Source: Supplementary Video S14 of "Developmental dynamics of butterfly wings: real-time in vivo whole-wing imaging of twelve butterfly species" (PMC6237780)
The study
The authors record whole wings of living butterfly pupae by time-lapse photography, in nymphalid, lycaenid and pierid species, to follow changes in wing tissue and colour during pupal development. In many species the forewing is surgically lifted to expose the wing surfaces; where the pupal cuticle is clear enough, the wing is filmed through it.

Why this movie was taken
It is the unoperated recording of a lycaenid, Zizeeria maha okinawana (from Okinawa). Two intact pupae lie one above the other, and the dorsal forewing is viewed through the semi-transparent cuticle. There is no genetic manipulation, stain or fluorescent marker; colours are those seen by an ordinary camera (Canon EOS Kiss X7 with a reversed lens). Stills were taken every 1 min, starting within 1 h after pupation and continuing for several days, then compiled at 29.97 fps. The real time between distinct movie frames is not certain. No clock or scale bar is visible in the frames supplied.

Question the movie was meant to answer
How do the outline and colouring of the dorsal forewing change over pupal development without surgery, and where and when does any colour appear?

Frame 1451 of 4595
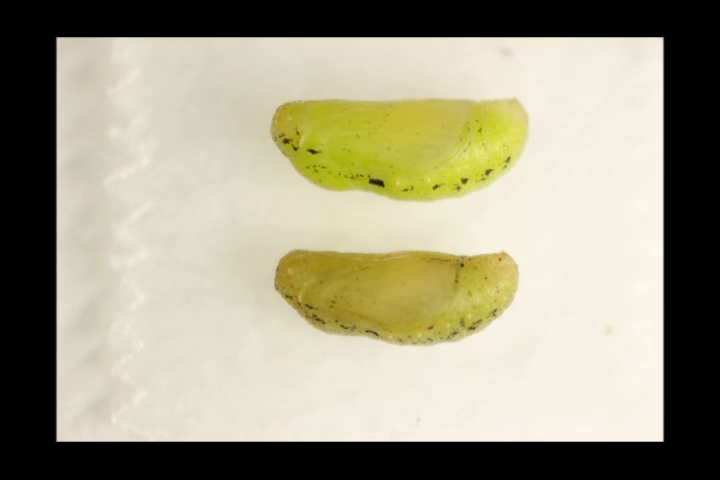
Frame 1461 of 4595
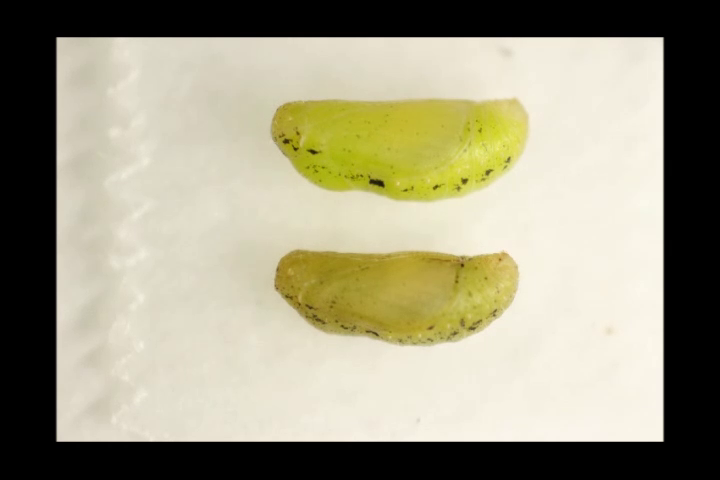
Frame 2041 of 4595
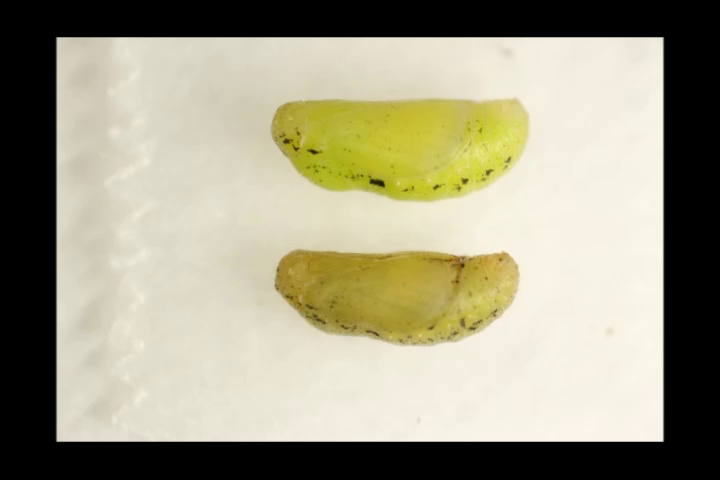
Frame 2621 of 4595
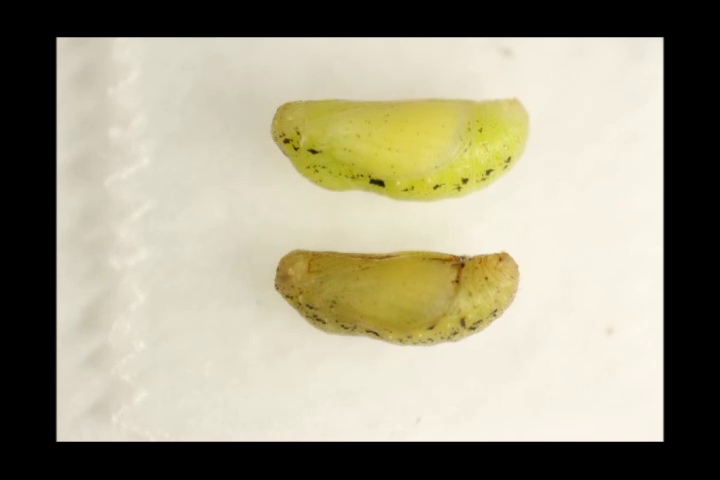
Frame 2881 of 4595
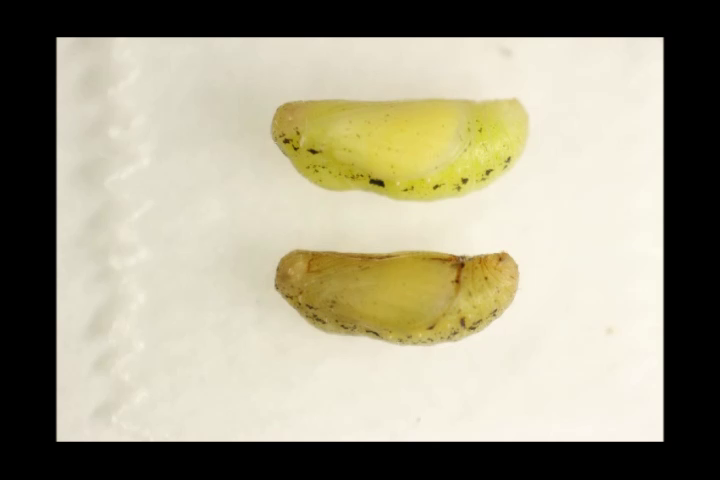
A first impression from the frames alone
The lower pupa's delay looks fixed and acquired early, rather than a slower rate of development. The frames and notes give cuticle spots levelling off near 200 (upper) and 300 (lower), the wing yellowing step at 1400-1600 against about 1950-2100, and eye darkening about 500 frames apart. The gap is about 100 frames early, about 500 by mid-development, and still about 500 for the eye. Proportional slowing would make it keep growing. Inference: the lower animal paused or started late, probably before frame about 1950, then ran at near-normal rate. A delayed ecdysteroid rise is one possible cause. Insects with damaged tissue are known to delay development through hormone timing. The pause may be linked to the early browning that only this animal shows.

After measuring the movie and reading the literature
Dying butterfly pupa falls behind its neighbour early
In one pair of butterfly pupae filmed together, shell spots darken in step, but the animal that later died reaches its wing change and the midpoint of eye darkening about 17-18 hours late, with a more drawn-out eye change, so the lag is fixed only between midpoints.

What speaks against the finding comes first. It rests on one pair of pupae, one of which died. Its early 100-frame gap is not real, its eye lag is not constant, and the decisive late test, wing blackening, falls outside the movie. None of four other movies opened has two pupae to repeat it.

Two intact Zizeeria maha pupae share one frame and one light, whose daily cycle of about 704 frames and the 9116-min end of Fig. 8c give about 2 min per frame.

Measured against neighbouring cuticle, the black spots darken together: half-contrast at frame 65 in both animals, with overlapping times in all nine mask choices. The apparent early gap came from browning. Late pupation is therefore excluded.

The outer wing then yellows in a sharp step at 1465 in the upper pupa and 2017 in the lower, a lag of 552 frames or 18 h. The time was lost between about 160 and 1950. Nothing measured tells a pause from running at 0.72 of the upper's rate.

The eye midpoint lags by 516 frames in lightness, and by 512 and 520 in red and green optical density, which cancels a shared brown filter. A uniform stretch taken from the wing would put it near 4110, not 3501. So the midpoint-to-midpoint interval is preserved, at 0.98 of the upper's. But within the eye change the lag climbs from 308-376 at onset to 608-712 at completion, and the change takes 1.5-2.3 times as long. The first reader's own refuter, unequal lags, is partly met, and 'near-normal rate' holds for one interval only. The slow eye may not be pathological: S12, another Z. maha pupa that coloured its wings, takes about as long in red (602-651 against 652 frames). S12 also shows the wing step, but its step-to-eye interval varies with channel and does not test the rule.

The supplement says the bottom animal died soon after imaging, and it browns all over from about 4100. An ailing pupa that lost time early is the simplest account; illness as cause, hormone timing and any link to browning are untested.

The source paper shows and counts only the upper pupa and plots no lag. The nearest opened paper reports that cooled Polyommatus icarus pupae halt and then develop for a normal span. What remains new is a tissue-by-tissue timing of one spontaneous case, of modest interest.

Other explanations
Late pupation or start: contradicted by equal spot kinetics, within about 10 frames (20 min) at midpoint; under 0.03.
Uniform slowing from the start: contradicted; predicts eye midpoint about 600 frames too late and late spots; 0.05.
Slow running (0.72 of the upper's rate) rather than a pause before the wing step: not separable, no matched landmark between about 160 and 1400. About even with a pause; both fit the favoured account.
Continuing tissue-specific slowing through illness, with the equal midpoint lags a coincidence: 0.3.
Browning cuticle distorting the eye curve: tested by optical density. It cancels a shared filter and the eye is still 1.5-2.3x slower, so it does not explain all of it; uneven browning between eye and reference remains possible; 0.1 that it is the main cause of the slow eye. It cannot make the wing step, which runs against the browning trend.
Viewing angle or ordinary variation in eye duration: open, given S12.
Delayed ecdysteroid rise: compatible, no data here.

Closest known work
PMC6876796 (opened, passages), nearest: in the lycaenid Polyommatus icarus, cooling fresh pupae halts development, and they eclose 8-10 days after warming, against an 8-10 day uncooled course; pupae cooled past an ecdysteroid threshold continue more slowly and none emerges defect-free. Same: early arrest, then roughly normal duration. Differs: imposed cold, groups, eclosion as endpoint. Left as new: tissue-by-tissue lag in one spontaneously failing pupa beside a healthy one.
PMC3496736 (opened, passages): Drosophila larval disc damage delays later transitions with reduced ecdysteroid synthesis genes, not after a checkpoint; cites moths. Differs: larvae, known damage.
PMC8320941 (opened, passages): real-time Z. maha pupal wings; 13 C larval rearing lengthens development. No offset-versus-stretch comparison in the passages read.
PMC10256707 (not opened; abstract): eye and wing ommochromes in Bicyclus.

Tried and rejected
Went against the finding or my reading: spots show no early lag; eye lag varies 308-712 within one transition; S12 eye duration in red equals the lower pupa's; S12's step-to-eye interval depends on channel, about 1140-1475 frames (1340/1394 for the step, 2535-2815 for the eye), so S12 does not confirm a fixed interval; a single stretch beats a constant offset when spots are included (155 vs 252); a whole-curve wing fit gave offset 24, R2 0.954, against stretch 1.40, R2 0.978; I distrust that offset because it ignores the visible step, but it is not support.
Rejected measures: raw spot brightness; raw eye brightness, contaminated by browning and a light step near 2881; thorax and wing base as third landmarks, hidden by browning; the upper's outer-minus-mid b* fall at 650-1350, no clear match in the lower.
Could not run: wing blackening as a late test. Upper 4249; a fixed lag predicts about 4800, past the end. The lower's fall at 4337 is whole-body browning, with the abdomen darkening too. No second pair, no hormone data. S17 and S19 are other species with one pupa, S13 a small lifted-wing view.

